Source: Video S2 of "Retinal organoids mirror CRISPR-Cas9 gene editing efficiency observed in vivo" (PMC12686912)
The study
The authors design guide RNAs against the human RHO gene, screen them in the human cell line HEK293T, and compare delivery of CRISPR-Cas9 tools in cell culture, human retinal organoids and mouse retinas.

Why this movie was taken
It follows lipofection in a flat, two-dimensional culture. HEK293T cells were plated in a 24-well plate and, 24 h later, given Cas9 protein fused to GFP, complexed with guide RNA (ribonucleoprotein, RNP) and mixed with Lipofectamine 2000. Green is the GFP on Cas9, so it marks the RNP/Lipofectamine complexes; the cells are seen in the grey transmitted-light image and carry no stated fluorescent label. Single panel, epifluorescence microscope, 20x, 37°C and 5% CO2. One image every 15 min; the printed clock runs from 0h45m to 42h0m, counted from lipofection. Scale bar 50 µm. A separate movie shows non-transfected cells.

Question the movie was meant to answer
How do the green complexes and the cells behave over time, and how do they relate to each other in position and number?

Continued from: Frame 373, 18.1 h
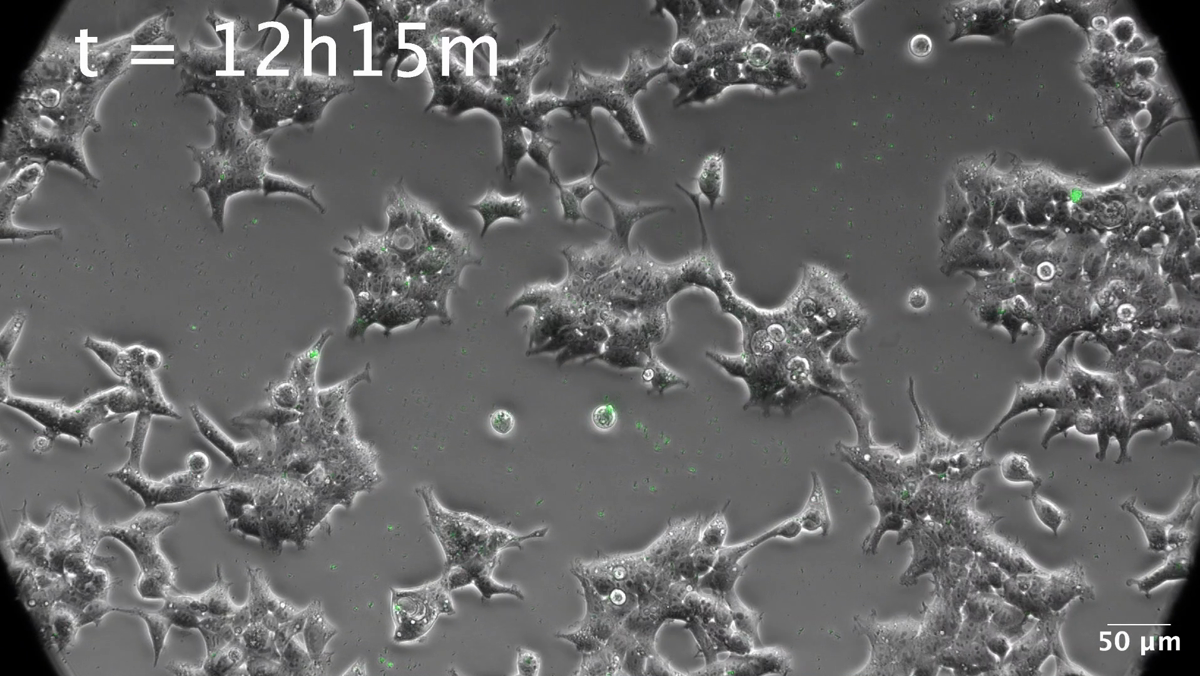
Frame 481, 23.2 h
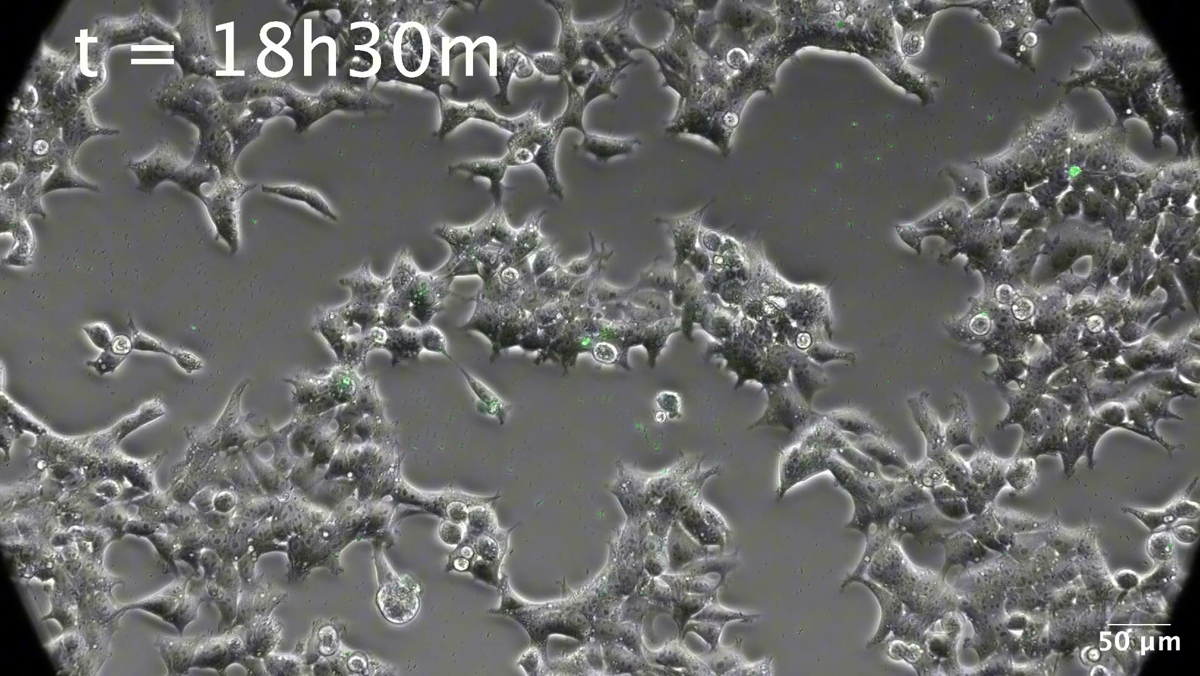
HEK293T cells now redistribute Cas9-GFP cargo through cell loss, contact and colony fusion. The less loaded round cell collapses between 13h45 and 14h0, leaving a GFP-positive residue. A thin cell from the neighbouring island reaches it by 17h30 and now carries GFP there, so cargo left by one cell has probably passed to another, though uptake is unproven.

The heavily loaded round cell's clump shifts around its margin and protrudes beyond it, so much of it was probably still surface-bound. This cell comes to lie against the central island by about 15h15, and the clump ends up within the island's border. The complex first captured by the forked cell's arm is now a looser cluster of puncta inside a colony with no clear loss of total signal, which fits break-up or endosomal spread rather than degradation. Another isolated cell rounds by 17h0 and constricts into two by 17h45, which fits division, although the halves share one outline by 18h15.

Growth and migration join the islands into an arch, while the large GFP-positive body remains in its sheet. One lightly loaded, vacuolated cell near the lower island now appears swollen and round, possibly from stress, but other vacuolated cells lack obvious GFP. A faint GFP haze is building over the central cells, probably blurred internal or surface cargo. No nuclear Cas9-GFP is resolved.

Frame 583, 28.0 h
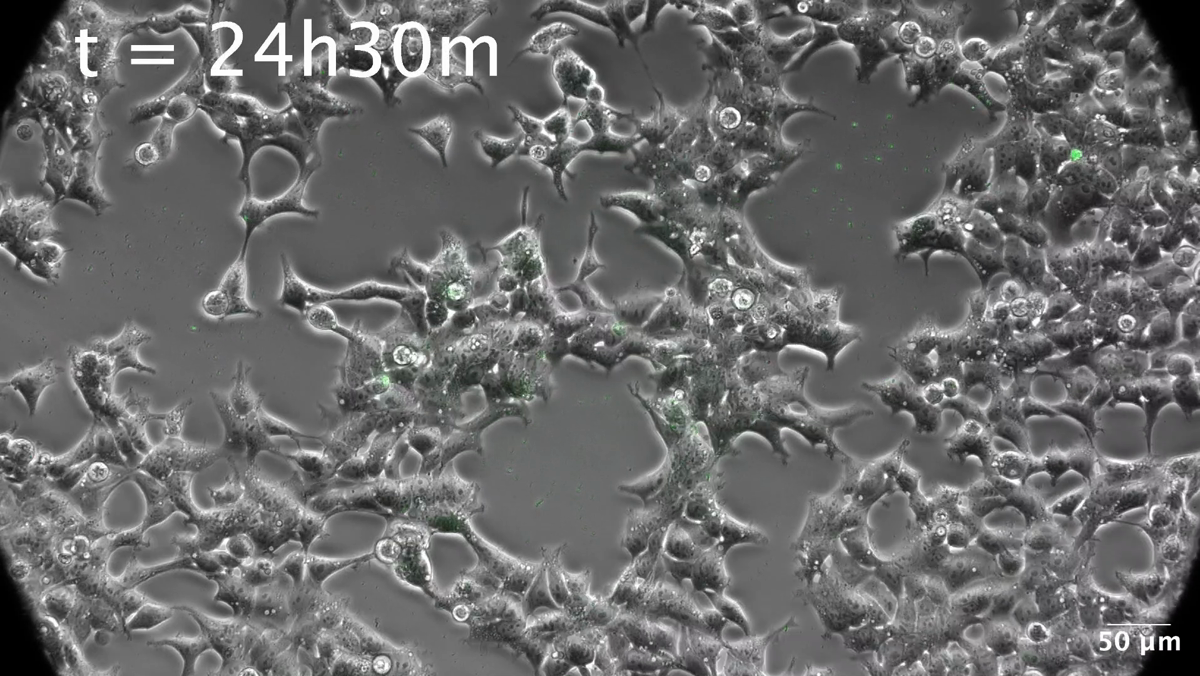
The HEK293T cells keep recovering, moving and closing gaps, carrying Cas9-GFP with them. The thin cell that picked up the residue rounds and loses its link to the colony by 19h15, stays rounded and uneven for about two hours, then rejoins the central colony by 22h30 and flattens, its puncta spreading along that border. Loading therefore did not commit it to death. The swollen, vacuolated cell also elongates from about 20h30, so the stress I suspected was probably reversible.

The lower island sends an arm to the other isolated cell by about 21h30; substrate puncta beside it vanish by 22h0 to 22h30 as GFP appears in the arm, which probably is capture during contact. By 24h30 the arm joins the central colony, which also fuses with the upper one. A stalked cell with little GFP rounds by 22h30 and is two lobes at 23h0, which fits division, but a single outline remains by 23h30, so separation may have been incomplete or one half hidden.

The heavy clump at the central border shrinks to faint puncta, through dispersal, degradation or quenching, while a hazy GFP signal spreads over the central cells, covering about a third of their area by 24h. That fits cargo broken into many small, blurred pieces, but release into the cytosol cannot be excluded. The large GFP-positive body stays bright. Complexes on open substrate persist at unchanged brightness, and no nuclear GFP is resolved.

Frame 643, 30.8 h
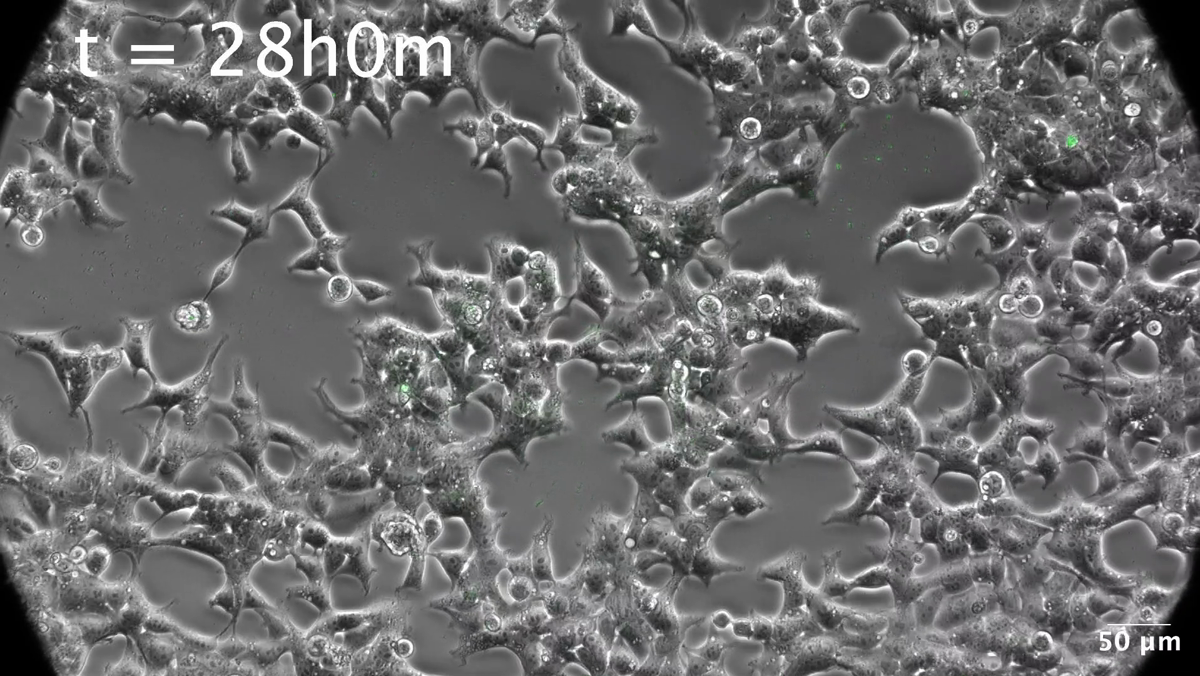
The HEK293T cells keep proliferating and rearranging while their Cas9-GFP cargo becomes weaker and more scattered. Hazy signal over the central cells peaks at 24h to 26h and covers about half as much of them by 28h0, leaving scattered puncta and one bright spot near the colony's side. That spot is the complex first captured by the forked cell's arm, and it has kept most of its signal. Complexes still on open substrate keep their brightness until cells arrive, so the loss belongs to cell-held cargo rather than to bleaching. Lysosomal degradation and dilution by division could both contribute, though acid quenching or focus may too. The large GFP-positive body barely changes.

At the central colony's pointed lobe, rounded cells appear by about 26h and are flat by 26h45, which could be division, although a granular body floats beside the lobe at 27h0 and a cell may have been shed. Growth is not simple filling: a notch opens behind that lobe. A cell hanging from the chain above the central colony rounds by 26h0 and becomes two by 27h15 to 27h30, and the upper colony's edge meets that pair by 28h0. One tethered cell becomes rounded and granular with a few GFP puncta, and one in the lower colony rounds without obvious heavy GFP; both are possibly dying. No nuclear Cas9-GFP is resolved.

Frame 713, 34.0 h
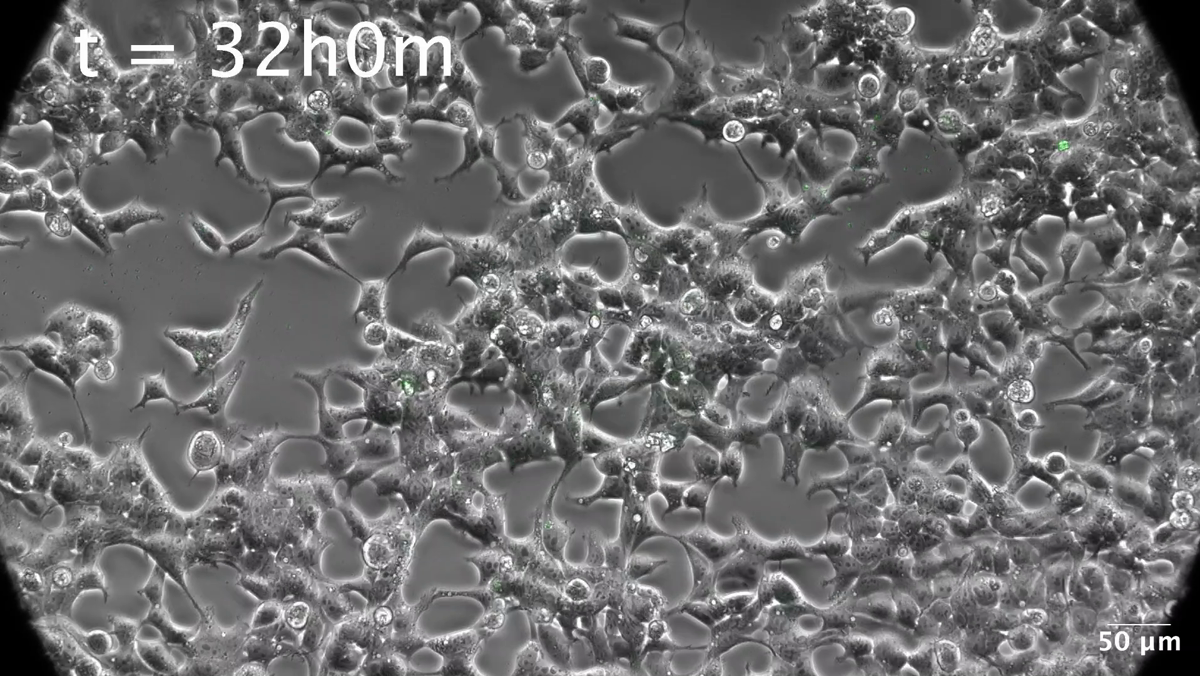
The HEK293T cells are closing the remaining gaps, and their moving edges gather Cas9-GFP from the substrate. The upper and central colonies knit together around a narrow gap by 30h30. A GFP-positive cluster at that gap's margin at 28h30 is inside the joined sheet afterwards. As cells advance into the bay beside the upper colony, its scattered puncta become fewer and a cluster brightens inside the colony's edge by 29h45, while puncta not yet reached stay in place. Cells probably sweep up small complexes and concentrate them, though uptake is unproven. A new oval hole by 32h0 shows the sheet still pulls itself open.

The tethered granular cell I called possibly dying elongates, joins cells below by about 29h15 and respreads with its small GFP puncta, so its rounding was reversible. The lower colony's rounded cell does not recover, and another near the upper gap stays round for four hours, longer than ordinary mitosis; both lack obvious GFP. Blebbed clusters in the central sheet suggest some death. The large GFP-positive body and the compact complex first captured by the forked cell's arm persist, while the haze over central cells keeps fading. No nuclear Cas9-GFP is resolved.

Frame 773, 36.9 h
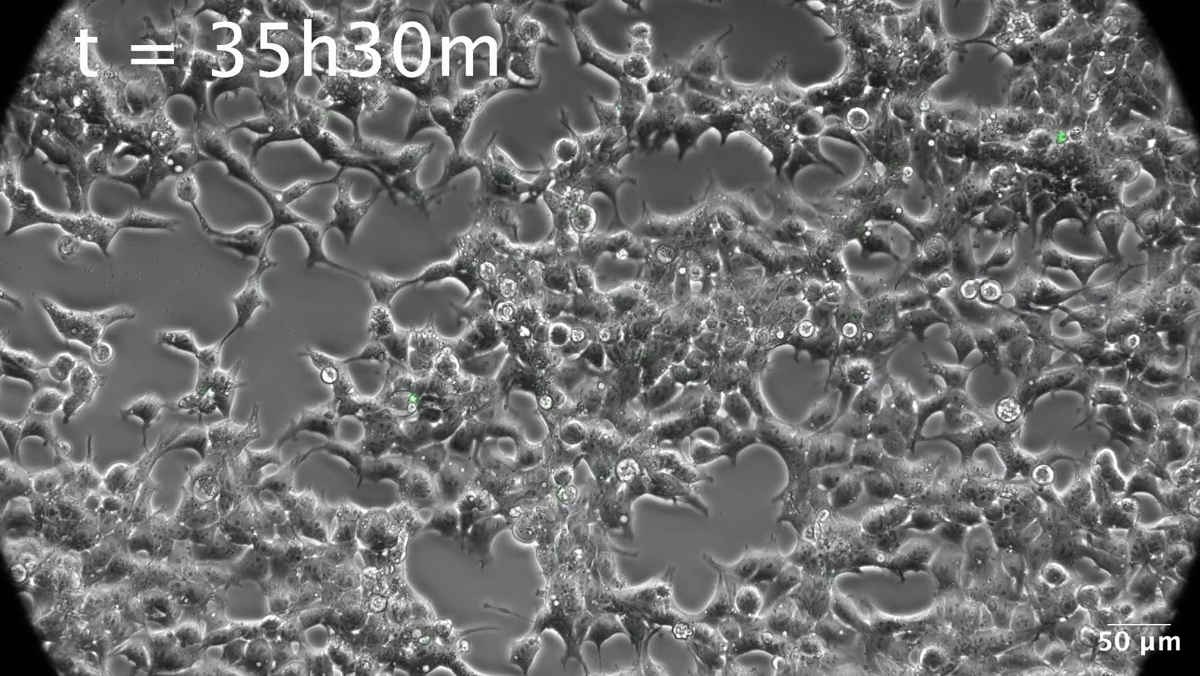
The HEK293T sheet is thickening into a near-continuous layer, but openings keep forming elsewhere, probably because crowded cells contract. Cells fill the bay beside the upper colony, and a hole in the central colony shrinks until it closes by 35h30. Over the same hours the lower bay becomes a broad, lobed gap and a rounded hole opens beside the central sheet by 35h0, then enlarges. Growth and crowding probably supply cells, while tension along their borders moves the gaps.

No complexes are now detectable on open substrate, and the central haze has almost gone. The large GFP-positive body holds steady, and so does the compact complex first captured by the forked cell's arm, so degradation and dilution have removed the dispersed cargo far more than these two aggregates; focus and overlying cells may hide some. A cell carrying GFP puncta rounds below the central colony by 34h45 and splits into two at 35h30, so a loaded cell can still divide. A granular, rounded cell without obvious GFP stays round at the bay's edge for more than an hour. Rounding therefore still does not track cargo. No nuclear Cas9-GFP is resolved.

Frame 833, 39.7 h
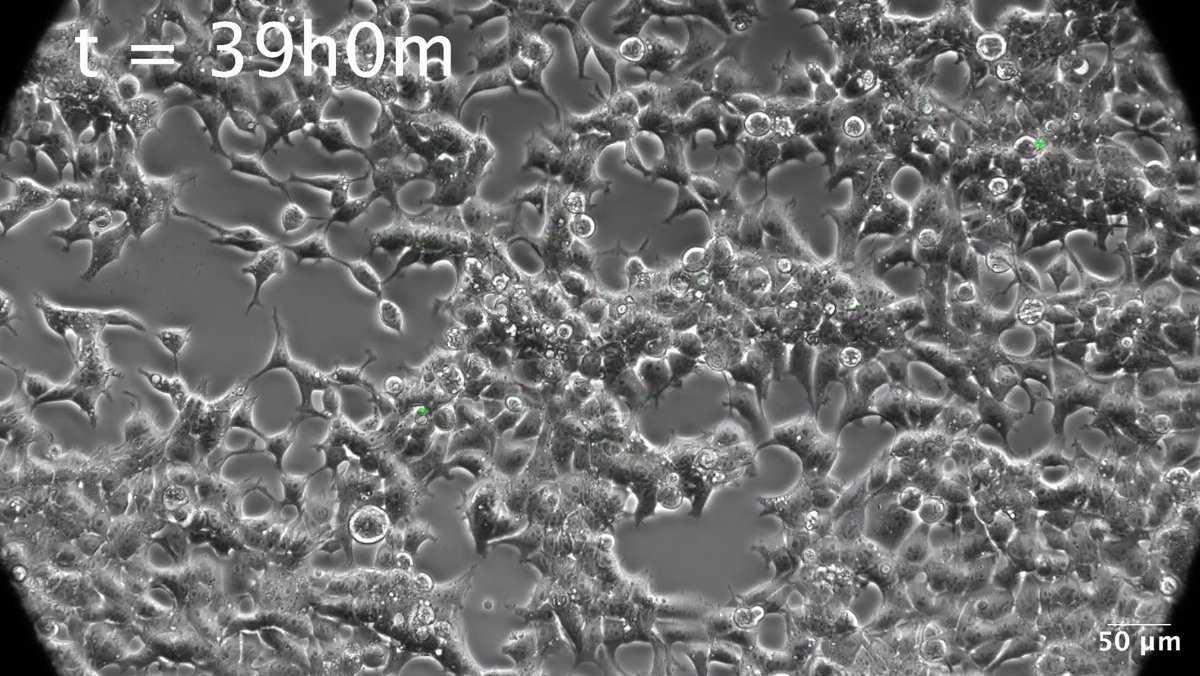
The HEK293T cells remain attached and mobile, and the layer opens in some places about as fast as they fill it elsewhere, probably through contractile tension. The central sheet gathers into a denser, rougher band. Thin cells cross the rounded hole beside it, while a new hole opens closer in by 37h0 and widens, and cells push into both lower gaps. On the other side, a cell bridging to the central sheet loses that link by about 37h15 and becomes an oval body on a thin tether. Contraction of crowded cells probably outpulls weaker junctions.

Some cells look unusual. A large, broad cell near the lower gap rounds up between 37h0 and 37h30 into a sphere about 30 µm across, without obvious GFP. It keeps a smooth, intact outline to 39h0, which fits mitosis of an enlarged, perhaps polyploid cell, with swelling before death as the alternative. A round cell above the central sheet stays round throughout, too long for ordinary mitosis.

Two compact Cas9-GFP sites persist. The punctate cell that divided below the colony has spread, and its puncta are no longer distinct. Faint signal along the central sheet's upper border from about 37h could be cargo in thick cells or a focus change. No nuclear Cas9-GFP is resolved.

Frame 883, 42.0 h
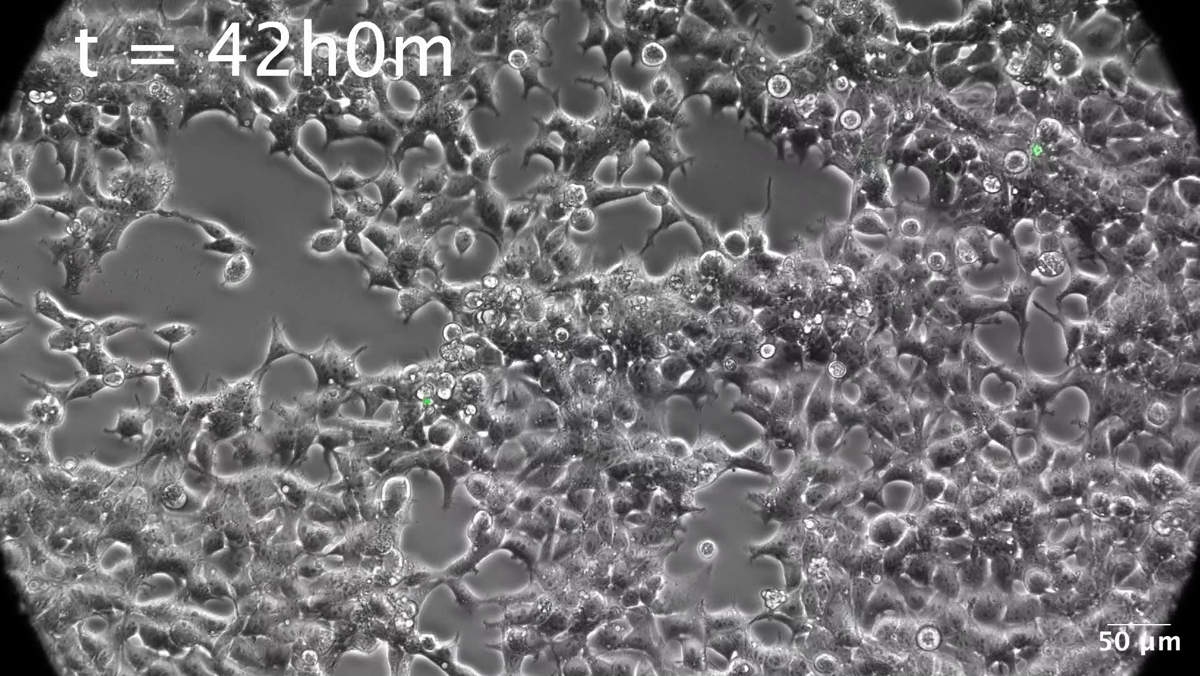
The HEK293T layer ends the movie attached but probably under strain, with its weakest bridges giving way. Between 40h45 and 41h30 the cells separating two gaps above the central sheet pull apart, and the gaps merge around a thin leftover process. Over the same period the chain of cells spanning the large bay breaks and one part recoils into a hooked arm. Slow build-up of tension and abrupt junction failure would explain this, while cells still narrow the lower gaps.

The very large sphere breaks up between 39h30 and 39h45 into several small rounded bodies, four or five at 40h0, and spread cells fill the place by 40h15. That favours multipolar division of a polyploid cell over rupture; in other cell lines, polyploid cells from failed cytokinesis or fusion often divide this way (PMC6721694). Rounded, blebbed cells cluster more densely around the lower Cas9-GFP load, but similar clusters form nearby without GFP, so crowding or ordinary death could be responsible.

Only two compact Cas9-GFP sites remain obvious: the large body, present since 0h45, and the complex the forked arm captured at 5h30. Dispersed complexes have gone, through probable uptake, dilution and degradation. Nuclear Cas9-GFP never became resolvable, so editing cannot be judged here. Cells cover about 90% of this field near the end, against about 98% of the non-transfected one, but single fields cannot establish toxicity.

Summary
HEK293T cells acquire Cas9-GFP lipid complexes by sedimentation and by contact. At 0h45 the cells form small islands with about 24 detectable GFP sites. Sites rise to about 90 by 6h45 as complexes settle on cells and substrate. Cells draw some inward along protrusions: one by 1h15, another about 12 µm between 5h15 and 5h30. Dosing is very uneven, the five brightest objects holding about half of the detected GFP. Complexes on bare substrate stay fixed and equally bright until a cell arrives, then vanish from their place. Between about 10h and 25h cells divide, migrate and fuse into colonies, while most large loads shift, break up and fade. A GFP haze grows over the central cells, peaks at 24h to 26h and is almost gone by 35h. Two loaded cells divide (6h30 and 35h30), so loading does not stop division. By 42h0 a nearly continuous layer, repeatedly reopened by probable contractile tension, retains two obvious GFP sites: the large body present at the start and the complex captured at 5h30. Some cells round, bleb or disappear without consistent loading, and one giant round cell splits into several (39h45 to 40h0). No nuclear Cas9-GFP is resolved, and the haze cannot be told from blurred vesicles, so endosomal escape and editing remain untested.

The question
The movie answers for position and number, less so for fate. Complexes begin on substrate and cells (0h45 to 5h), are met by protrusions and margins, and end within the layer. Of 48 fixed puncta that started away from cells, typically about 20 µm off, all disappeared, 47 with a cell within 5 µm, and usually at undiminished brightness. Detectable sites fall from about 90 (6h45) to 30 (20h45), 6 (30h45) and two or three (after 37h), while cell cover rises from about 39% to 90%. The two trends are linked: cells clear the substrate as they cover it. This does not show that every cell received cargo, because degradation, dilution, quenching, focus and overlying cells also affect what is seen. Surface binding and uptake cannot be separated. A non-transfected field starts at similar cover and reaches about 98%, a hint of slower growth here, but one field each is too little to call toxicity.

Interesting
1. Protrusions pull complexes inward (0h45 to 1h15; 5h15 to 5h30, about 0.8 µm per minute on average), and by 7h0 the second lies over a small cell's body. Papillomavirus particles ride actin retrograde flow along HeLa protrusions at about 2 µm per minute and stop with blebbistatin (PMC2518865). I am confident of the movement, not of the mechanism. Image labelled actin and membrane in 3D, quench surface signal, and inhibit actin or myosin II.

2. A lost cell leaves GFP-positive residue at 14h0, and a neighbour carries GFP there by 17h30. Cargo could therefore be passed on after cell loss, complicating dose per cell. Confidence is moderate. Co-culture labelled loaded cells with differently labelled unloaded cells, and score internalised Cas9 and editing.

3. Substrate puncta do not fade, yet dispersed cargo in cells does, so bleaching is not the main cause. The complex captured at 5h30 still has much of its signal at 42h0, and the large body dims mainly before 15h. Perhaps small complexes are endocytosed and degraded while large aggregates resist it. Confidence is high for the contrast, low for the cause. Size-sort complexes and follow single cells in 3D with lysosome and pH-insensitive Cas9 labels, comparing protease inhibition and cell-cycle arrest.

